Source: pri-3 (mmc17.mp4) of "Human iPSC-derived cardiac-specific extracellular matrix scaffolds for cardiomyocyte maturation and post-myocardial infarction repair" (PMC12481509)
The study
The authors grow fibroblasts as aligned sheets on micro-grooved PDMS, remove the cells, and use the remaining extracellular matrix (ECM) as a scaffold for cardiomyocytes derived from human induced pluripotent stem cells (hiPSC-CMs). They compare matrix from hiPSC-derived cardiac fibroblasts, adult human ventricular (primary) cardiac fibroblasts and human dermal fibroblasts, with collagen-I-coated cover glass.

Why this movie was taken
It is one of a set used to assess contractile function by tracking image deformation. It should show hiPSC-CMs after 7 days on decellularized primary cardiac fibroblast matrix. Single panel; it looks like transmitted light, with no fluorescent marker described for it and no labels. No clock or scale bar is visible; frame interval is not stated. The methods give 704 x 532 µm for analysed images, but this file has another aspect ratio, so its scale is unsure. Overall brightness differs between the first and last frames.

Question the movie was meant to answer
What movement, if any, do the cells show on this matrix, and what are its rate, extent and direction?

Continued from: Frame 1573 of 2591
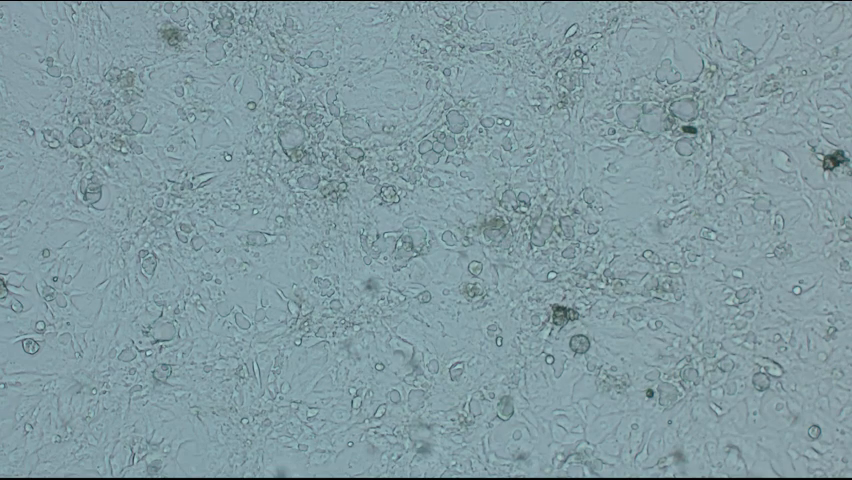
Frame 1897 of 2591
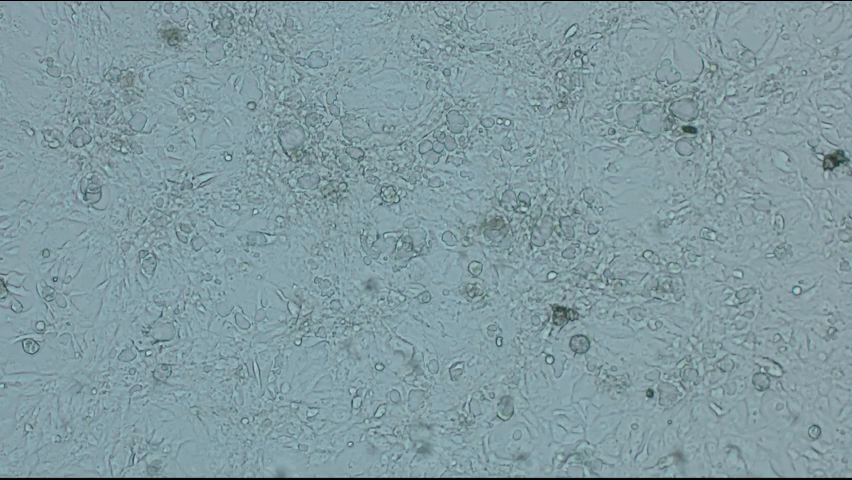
The cardiomyocytes beat six times here, near frames 1601, 1666, 1721, 1771, 1821 and 1865, and are at rest at the end. The first beats come after the longest pauses so far, 65 to 70 frames, and the pace then quickens to 40 to 50.

The pause is shared by the whole layer, so the site that sets the rhythm probably fired late, and no other group of cells took over in the gap. Beats after the long pauses are no larger than the rest, which suggests that calcium stores were already full at the ordinary pace; in these immature cells the size of a twitch seems little dependent on the interval before it over this range.

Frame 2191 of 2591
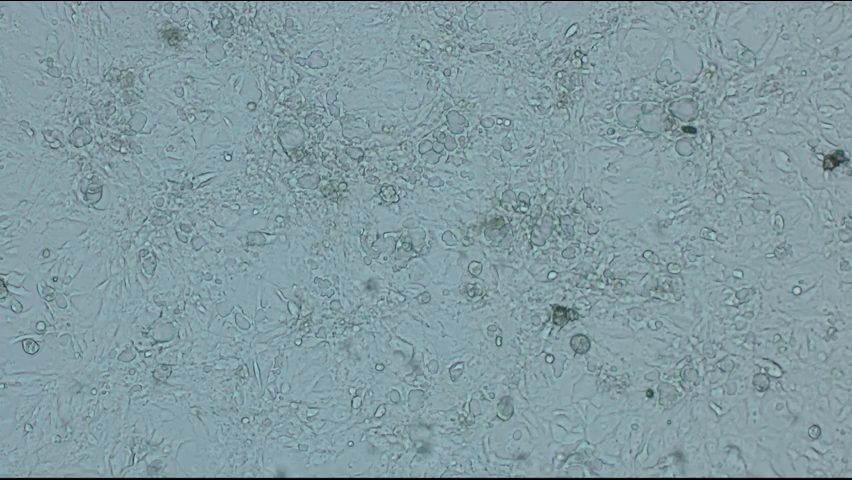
The cardiomyocytes beat five times here, near frames 1926, 1971, 2021, 2076 and 2128, and are shortening again in the last frame, after a pause of about 65 frames. At that moment the oval cell in the crowded patch and the rounded cells at the patch's edge are displaced, not at rest.

Patches throughout the field begin to shorten nearly together, mostly to within about one frame, with no steady sweep from one side to the other. An electrical wave crossing so small a field would take only a few milliseconds to tens of milliseconds at conduction speeds known from other cultures, too fast to resolve here. One small area beside a crowded patch moves two to three frames later than the rest; it may be slower cells, or passive material drawn along by neighbours.

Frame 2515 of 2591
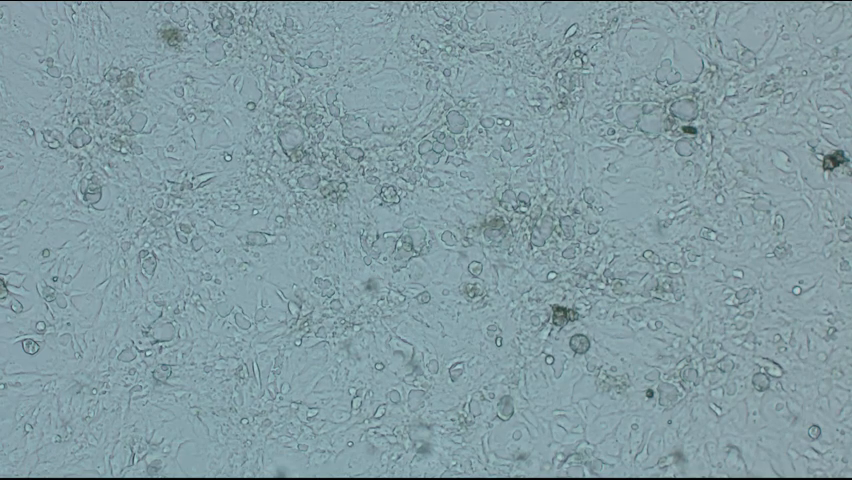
The cardiomyocytes release the beat that had just started and make six more, near frames 2241, 2291, 2353, 2411, 2459 and 2506; the last is being released as the stretch ends. The lobed rosette beside the smooth area and the oval cell in the crowded patch are carried with each beat and return.

The intervals, 45 to 65 frames, and the size of the shifts are like those at the start, so the pacemaking and the force have held up over about a minute and a half at an assumed 25 to 30 frames per second. The rosette is displaced without changing its outline, so it is attached to moving cells but need not itself contract. Still, spindle-shaped cells at the patch margins could be non-myocytes carried over from differentiation, which would add passive load.

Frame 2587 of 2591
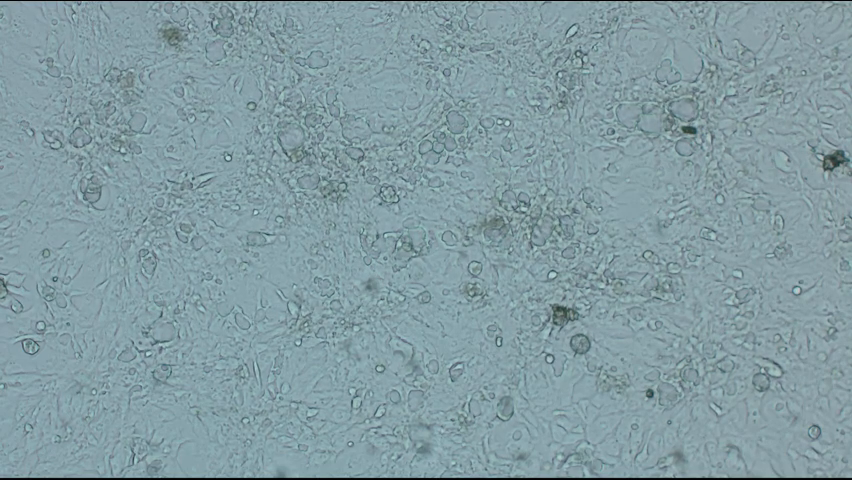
The cardiomyocytes end the recording still beating. They twitch near frame 2546 and are shortening again in the last frame, with two short intervals of about 40 frames. Their resting positions have shifted by only half a percent to a few percent of a cell length since the start, nearly equally everywhere, so this is slow drift of the field and not rearrangement.

Counting the opening twitch, about 51 beats occur, on average 52 frames apart with a spread of about 7. At an assumed 25 to 30 frames per second that is one beat every 1.7 to 2.1 seconds, or 29 to 35 per minute, each lasting about 0.4 to 0.5 seconds at half height. The most mobile cells shift by about 0.1% of the field width, under 1 µm if the field is about 704 µm wide. The cells pull in many directions with no common axis. Calcium or voltage imaging would show where the rhythm starts.

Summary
From other work, hiPSC-CMs beat when spontaneous action potentials release calcium, myosin shortens the sarcomeres, and integrins and cell junctions pass the pull to matrix and neighbours; clearing calcium lets them relax. In this movie the cardiomyocyte layer goes through the mechanical part of that cycle about 51 times. The recording opens in mid-twitch, the cells relax by about frame 21, and beats then follow roughly every 52 frames until the last frame, which catches another one. Cells shorten within about five frames, hold briefly, recoil over about ten and rest for about 30. The shifts are small, at most 2 to 3% of the length of a large cell, so they are easily missed by eye. Crowded patches across the whole field take part in nearly every beat, while smooth areas and loose debris barely move. Each beat ends with the cells back in place, so attachments hold, and beat size does not decline. Brightness changes, strongest early on, are unrelated to contraction.

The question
The movie answers yes: the cells contract, spontaneously and rhythmically. Rate: one beat per 52 frames on average, with single intervals from about 35 to 70. The true frame interval is unknown; at 25 to 30 frames per second this is 29 to 35 beats per minute, with twitches of 0.4 to 0.5 seconds at half height. Extent: a typical point moves about 0.02 to 0.03% of the field width and the most mobile cells about 0.1%, under 1 µm if the field is about 704 µm wide, but the scale is unsure. Direction: neighbouring patches pull different ways and no axis dominates. Timing: most regions start within about one frame of each other, so the layer behaves as one coupled unit, although the electrical wave itself is not seen. One field of one sample cannot show what the primary fibroblast matrix adds. In single companion movies, cells on primary fibroblast matrix beat about every 41 to 43 frames, and on collagen-coated glass about every 56.

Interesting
First, the beat has no common direction, and the elongated cells have none either, although the matrix came from aligned sheets. In a companion movie on hiPSC-derived fibroblast matrix, both the cells and their movement favour one axis, and aligned matrix of that kind has been reported to align hiPSC-CMs (PMC10669368). Here alignment cues may have been weak, lost or ignored. Confidence is high for the mixed directions, low for their cause. Staining fibronectin, collagen and α-actinin, then comparing angles with motion, would test this.

Second, crowded patches separated by smooth areas still beat together. Thin cells may carry the impulse across, or the matrix may transmit the pull. Confidence is high for the shared timing at this frame spacing, low for the route. Connexin-43 staining, fast calcium imaging across the gaps and a gap-junction blocker would separate these.

Third, many rounded or lobed bodies, including the rosette, ride with the beat but keep their outlines, while some spheres and dark particles stay still. The first are probably anchored to contracting cells, the second attached to still regions or to the support. Confidence is high for the difference in motion, low for what the bodies are. Viability dyes and troponin staining could tell vacuoles, poorly spread cells and dead remnants apart.

